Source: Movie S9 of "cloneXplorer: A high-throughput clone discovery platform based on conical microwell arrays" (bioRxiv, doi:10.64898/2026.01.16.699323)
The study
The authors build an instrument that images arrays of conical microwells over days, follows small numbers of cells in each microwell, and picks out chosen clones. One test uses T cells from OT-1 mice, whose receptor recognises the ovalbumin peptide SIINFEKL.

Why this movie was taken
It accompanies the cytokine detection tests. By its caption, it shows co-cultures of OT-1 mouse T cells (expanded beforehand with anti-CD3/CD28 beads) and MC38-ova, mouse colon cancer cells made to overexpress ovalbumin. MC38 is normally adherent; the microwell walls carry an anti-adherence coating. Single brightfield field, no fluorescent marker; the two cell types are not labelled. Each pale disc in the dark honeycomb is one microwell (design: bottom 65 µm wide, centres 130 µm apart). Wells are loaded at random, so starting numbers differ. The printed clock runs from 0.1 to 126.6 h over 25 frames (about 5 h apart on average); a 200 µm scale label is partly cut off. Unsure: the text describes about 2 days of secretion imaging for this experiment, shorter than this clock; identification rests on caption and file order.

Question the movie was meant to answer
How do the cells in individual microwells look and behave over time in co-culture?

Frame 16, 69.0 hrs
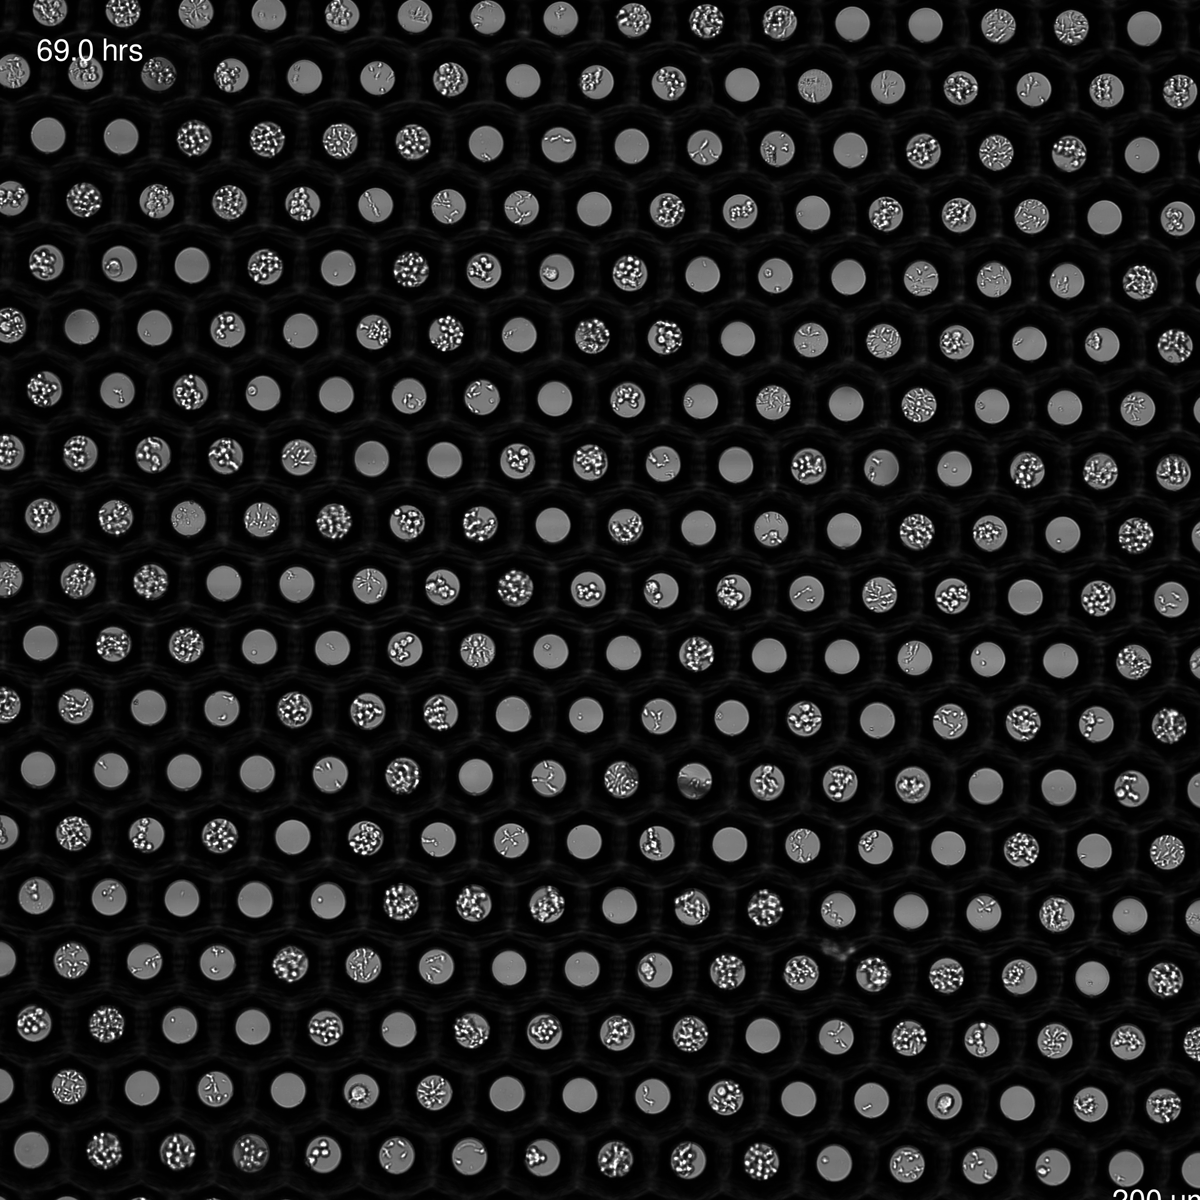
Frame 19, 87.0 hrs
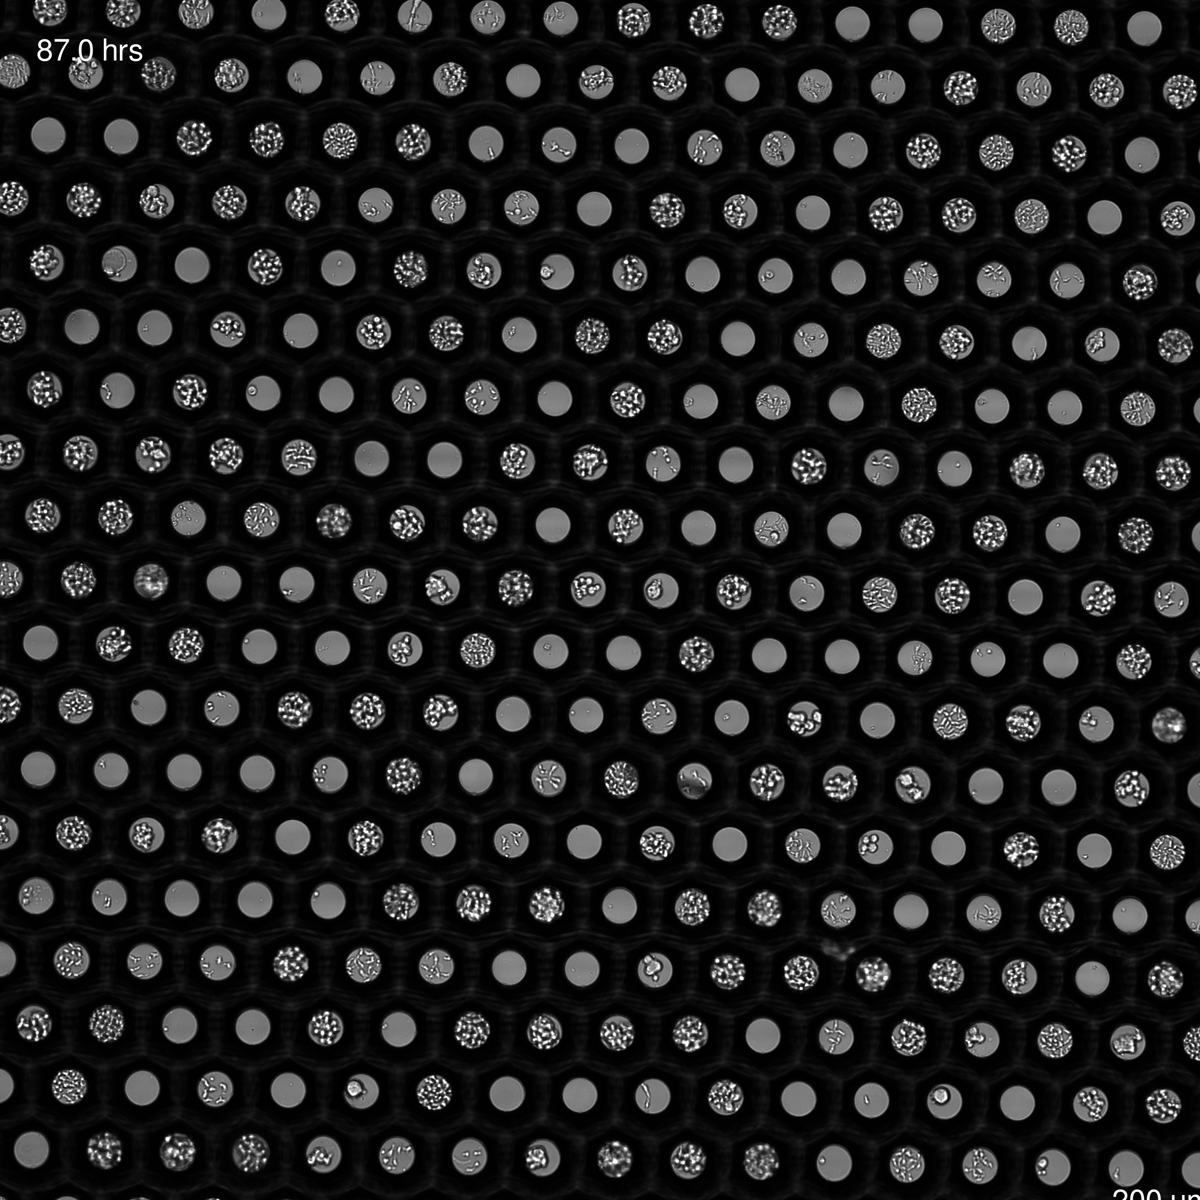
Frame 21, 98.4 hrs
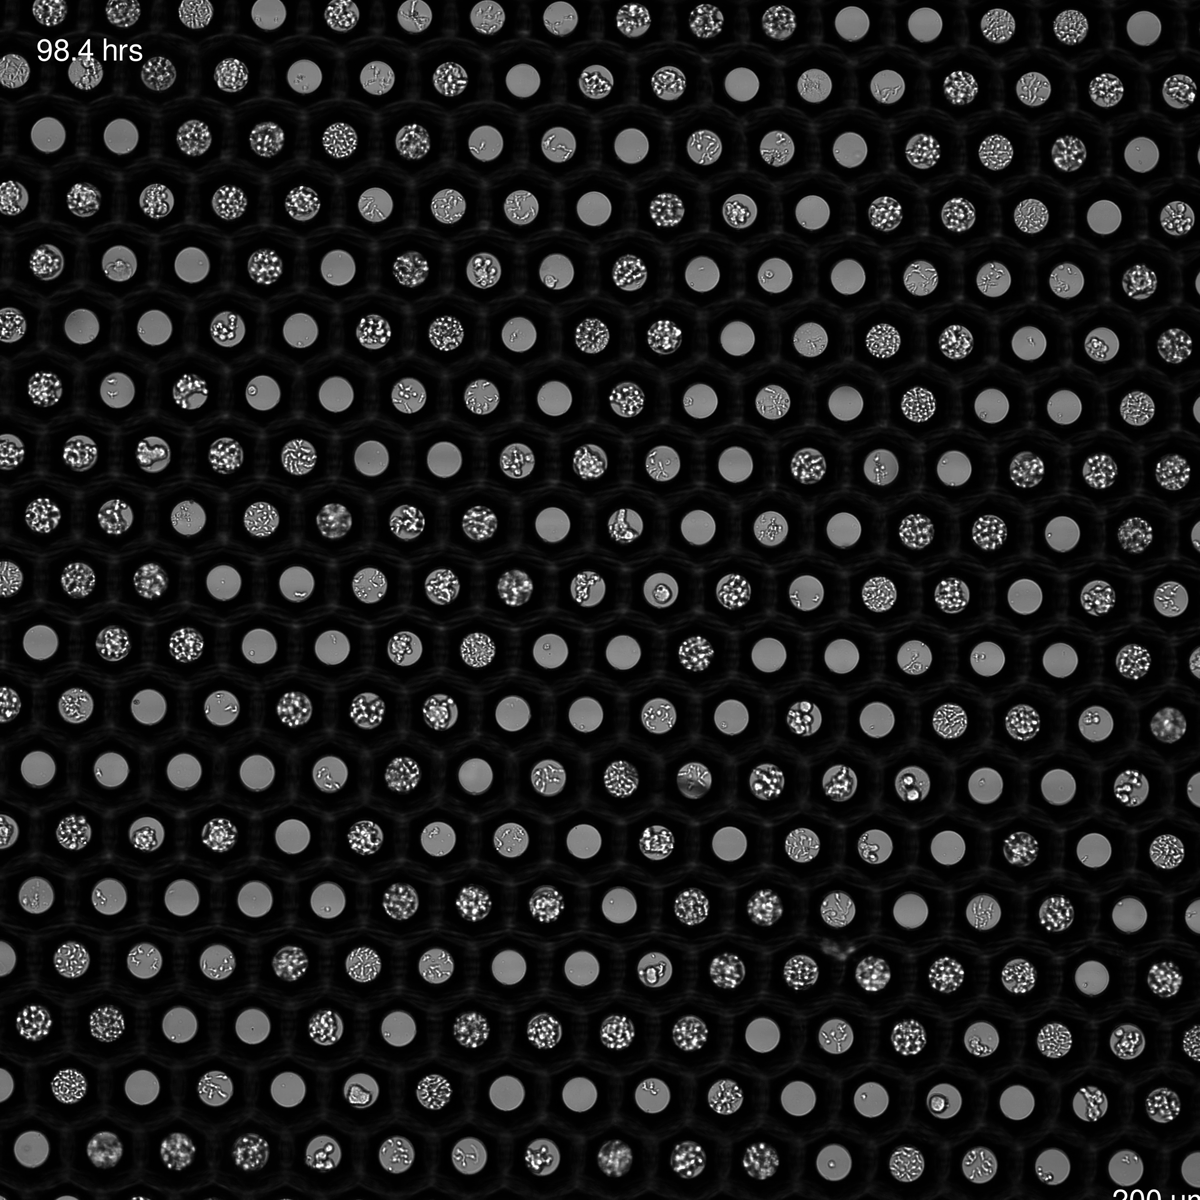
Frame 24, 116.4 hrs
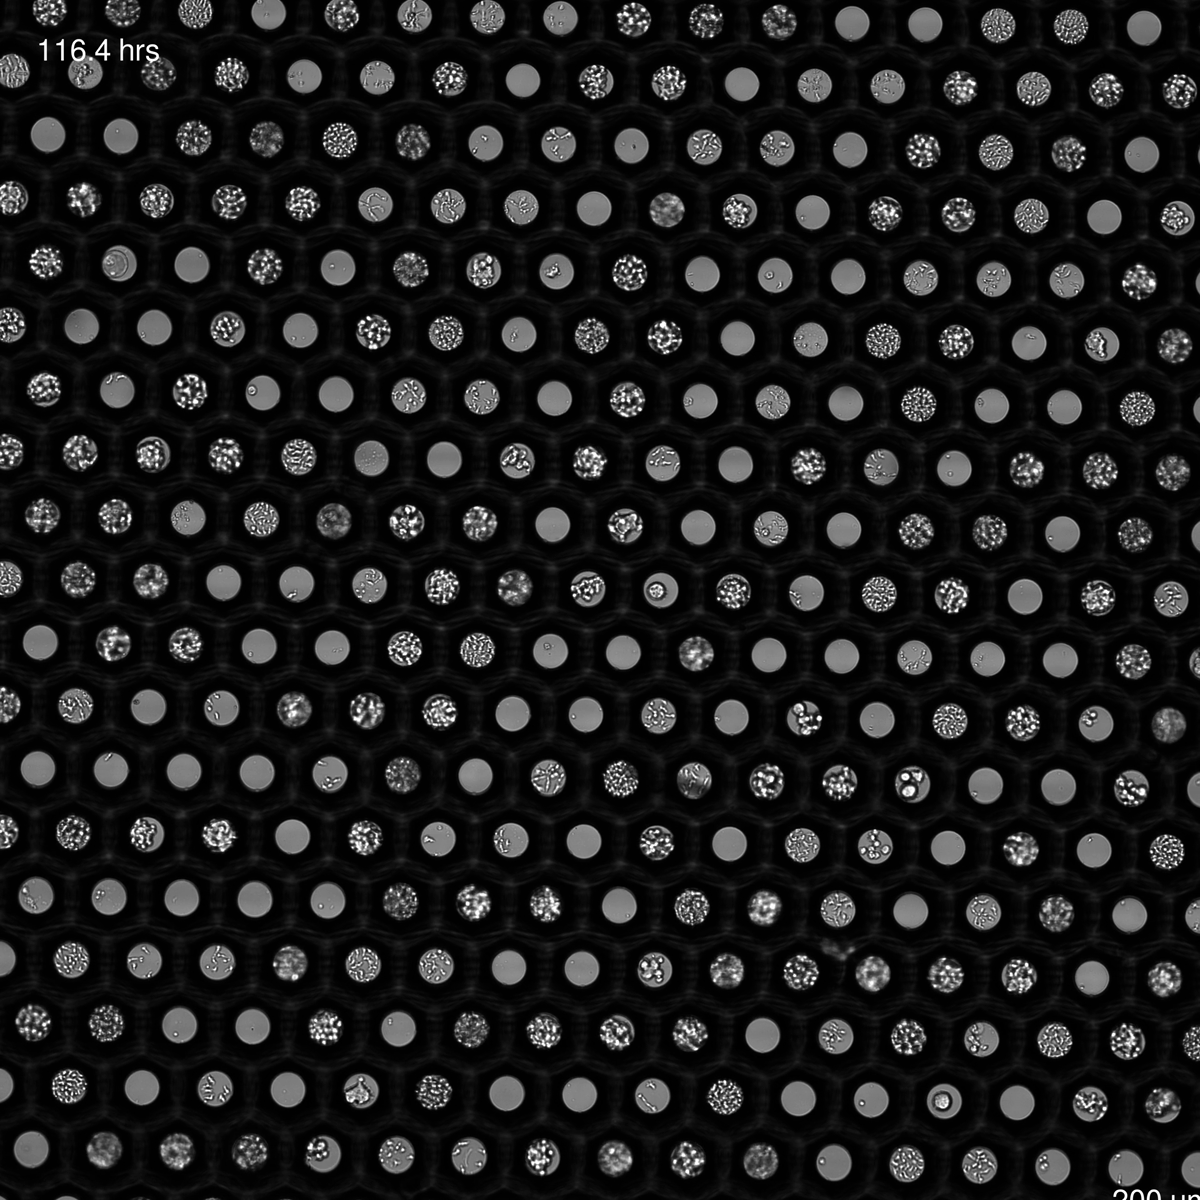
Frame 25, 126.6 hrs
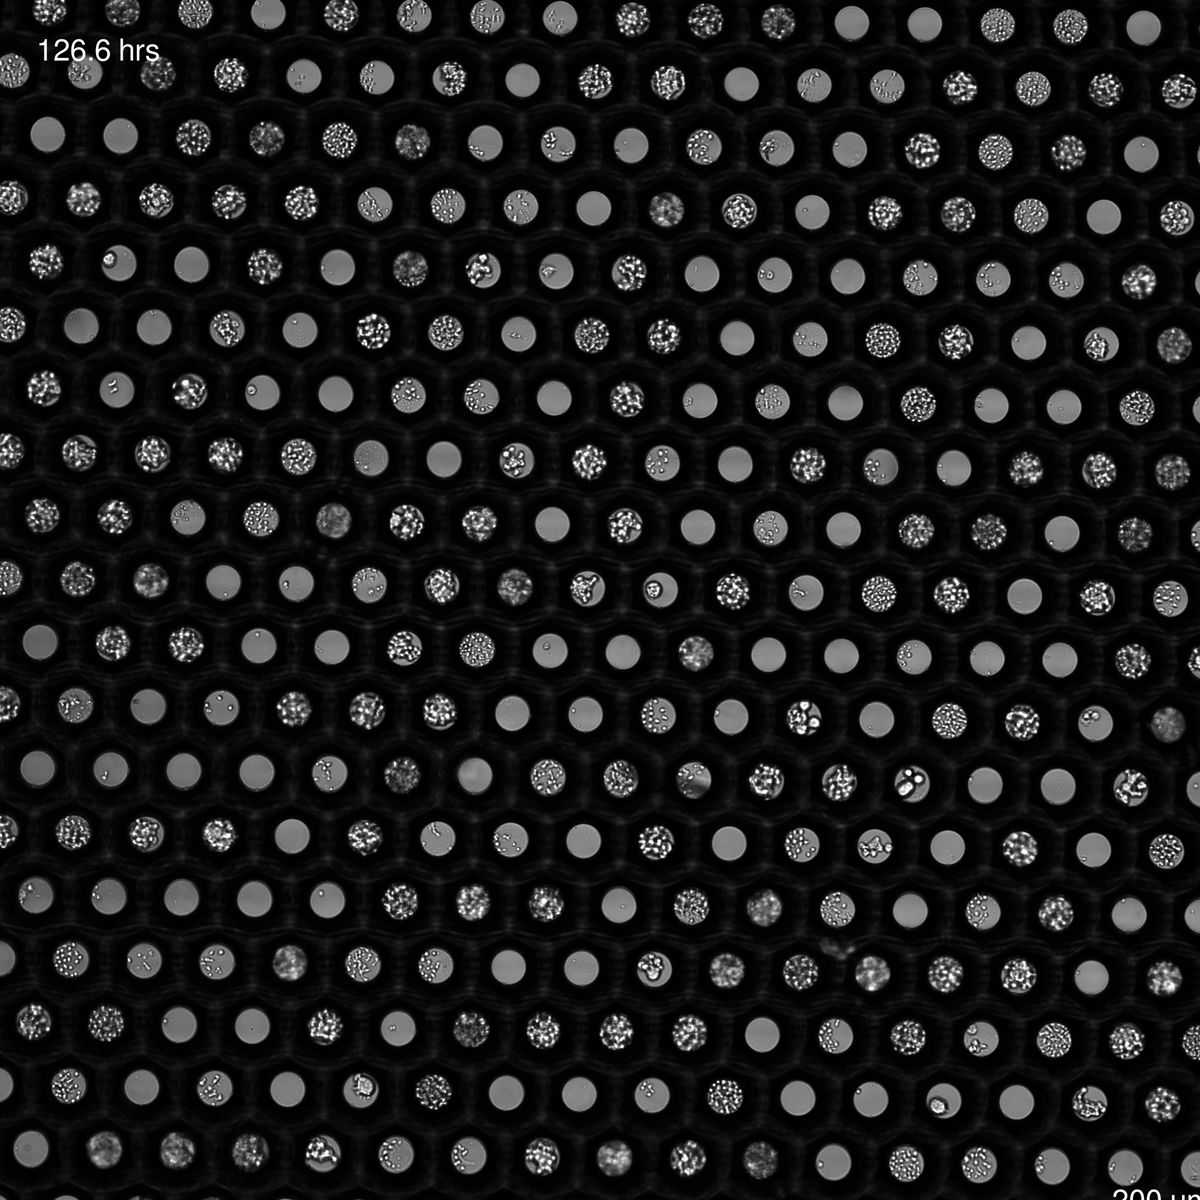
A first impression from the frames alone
A thin-walled balloon fills, folds, refills and contracts over about two days. Notes: it reaches more than 40 µm with a dense patch on its rim by 87 h, folds in by 98.4 h, refills by 104.4 h and is small and dense at 126.6 h. Refilling argues against a single lytic rupture and needs a resealed barrier and renewed inflow. Established: epithelial lumens can swell and collapse in cycles, and dying cells can form large blisters. Inference: a lumen made by tumour cells or a resealing blister are both possible, and 5-6 h sampling may hide faster cycles.

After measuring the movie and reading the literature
One tumour-well balloon dents, recovers, then shrinks
In one microwell of a T cell and colon-cancer co-culture (1 clear case among 286 wells scanned), a compact body became a thin-walled balloon about 45 to 50 µm wide, looked caved in at one time point, was round again six hours later and ended as a dense 25 µm ball; what it is made of and why it changed are untested.

This is one body in one well: 1 clear balloon among 286 wells scanned, with crowded wells unjudgeable. Its identity, whether it is sealed, and why it changed cannot be tested in this file, which has no labels, no focal stack and 5-10 h sampling.

What is seen. A compact refractile body of about 17-20 µm with a few small neighbours sits in the well until about 51 h. At 57 h it is a ring around a clear centre. It swells to a thin-walled sphere of about 45-50 µm whose interior is nearly as clear as empty medium, with a bright granular patch on one side. At 98.4 h the outline is indented, the patch in a notch between two membrane arcs. It is round at 104.4-116.4 h and a dense ball of about 25 µm at 126.6 h. Sphere-equivalent volume goes from about 4 to 60 and back to 8 pL. Drift, focus and repeated frames do not explain this. The observation stands.

The first reader's inference holds in part. A body that regains a smooth round outline was not simply lysed. But fluid loss at 98.4 h is not measured: the outline is cut by the well edge, the fit failed there, and two other wells lost more coverage at that frame. Resealing and renewed inflow are therefore inferred, not shown. Only the final contraction is measured.

The timing calls for caution. After 27 h images come every 6.0 h except before 98.4 h (5.4 h) and before 126.6 h (10.2 h). Both shape losses (2 of 2) fall in these 2 of 11 intervals, with stage shifts of about 0.3 px; the post-hoc chance is 1 in 55. Against a handling trigger, 50 other wells barely changed, the brightness step comes one frame later, and the paper reports no intervention. I hold it at even odds. An endogenous rhythm should not be claimed from one recovery.

The best reading is a fluid-filled tumour-derived body, somewhat more likely a small cyst than a giant-vacuole cell. No T cell role is shown.

The paper says only that MC38 cells grow as spheroids; Fig. 5 and Fig. S9 show no balloon. Fig. S10 and Movie 11, IFN-γ maps to 50 h by caption, stayed unopened. No other opened movie shows MC38 in brightfield. Inflation, collapse and re-expansion of small organoids is known (PMC7903752), as is a reversible giant vacuole in detached cells (PMC11542918). Only the setting is new.

Decisive test: membrane and nuclear labels plus impermeant dye, imaged every few minutes, with and without sham plate removal.

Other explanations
1. Single cell with one giant vacuole, 30%. For: begins as one round body of about 17-19 µm; the patch could be displaced nucleus and cytoplasm; detached epithelial cells can do this (PMC11542918). Against: the published case needs actin disruption; this body reaches about 50 µm with an uneven patch. No label to decide.
2. Resealing blister of a dying cell, 10-15%. For: cytotoxic cells may be present; final body dense and irregular. Against: swelling over about 36 h and return of the round shape.
3. Rotation, tilt or extension beyond the lit disc at 98.4 h without volume loss, 30% for frame 21 alone. For: lower edge cut by the rim; the coverage fall there was matched or exceeded in two other wells. Against: a sphere is round from every side, and frame 21 has a notch and two arcs. Does not explain 126.6 h.
4. Exchange of objects, under 5%: deep isolated wells, patch present throughout.
5. Spontaneous pressure rupture and reseal without handling, about 40%. For: described in small epithelial organoids (PMC7903752); most wells unchanged at the interruptions. Against: timing matches both interruptions.
6. Field-wide focus or display artefact, under 3%: edge sharpness steady.

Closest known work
Nearest, opened: PMC7903752 (passages read). Pancreas and cholangiocarcinoma organoids inflate, suddenly collapse to about initial size and re-expand; more often when small; modelled as pressure rupture. Same: fill, collapse, refill of small hollow bodies, shrinkage late in culture without medium change. Differs: matrix-embedded organoids, labelled cells, 30-min sampling, no T cells. Left as new: only the setting (one body in a MC38-ova/OT-1 well without added matrix), if it is a tumour body at all.
Opened: PMC11542918 (passages read). Detached epithelial cells with disrupted actin form one giant vacuole, reversible on re-attachment. Differs: drug-induced, single cells, the vacuole breaks up rather than folding and refilling.
Not opened, abstracts only: PMC6993169 and PMC10546075 (spontaneous blastocyst collapse); PMC8664257 (osmotic inflation and deflation of Hydra spheroids); PMC9166723 (T cells and cancer spheroids on chip, ballooning not mentioned in the abstract).

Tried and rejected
Texture mask: includes halo and satellites, so areas are too large; used only for relative change. Ellipse fit: failed at frames 16, 19, 21; discarded there. Search for a second balloon: quadrant views of the whole field at 87 h (left) or 93 h (right), plus other late views, and time strips of 11 other wells (two further strip positions missed their wells). They gave dense balls, fused clusters and a static dead body. One well near x=550, y=277 shows a small ring-like body at 69-87 h that is fragmented by 104-127 h; it never becomes a large thin-walled balloon. Crowded wells cannot be excluded. Field-wide response at the interruptions: too small to show general shrinkage, which speaks against a strong handling effect. Focus, drift and duplicates rejected.

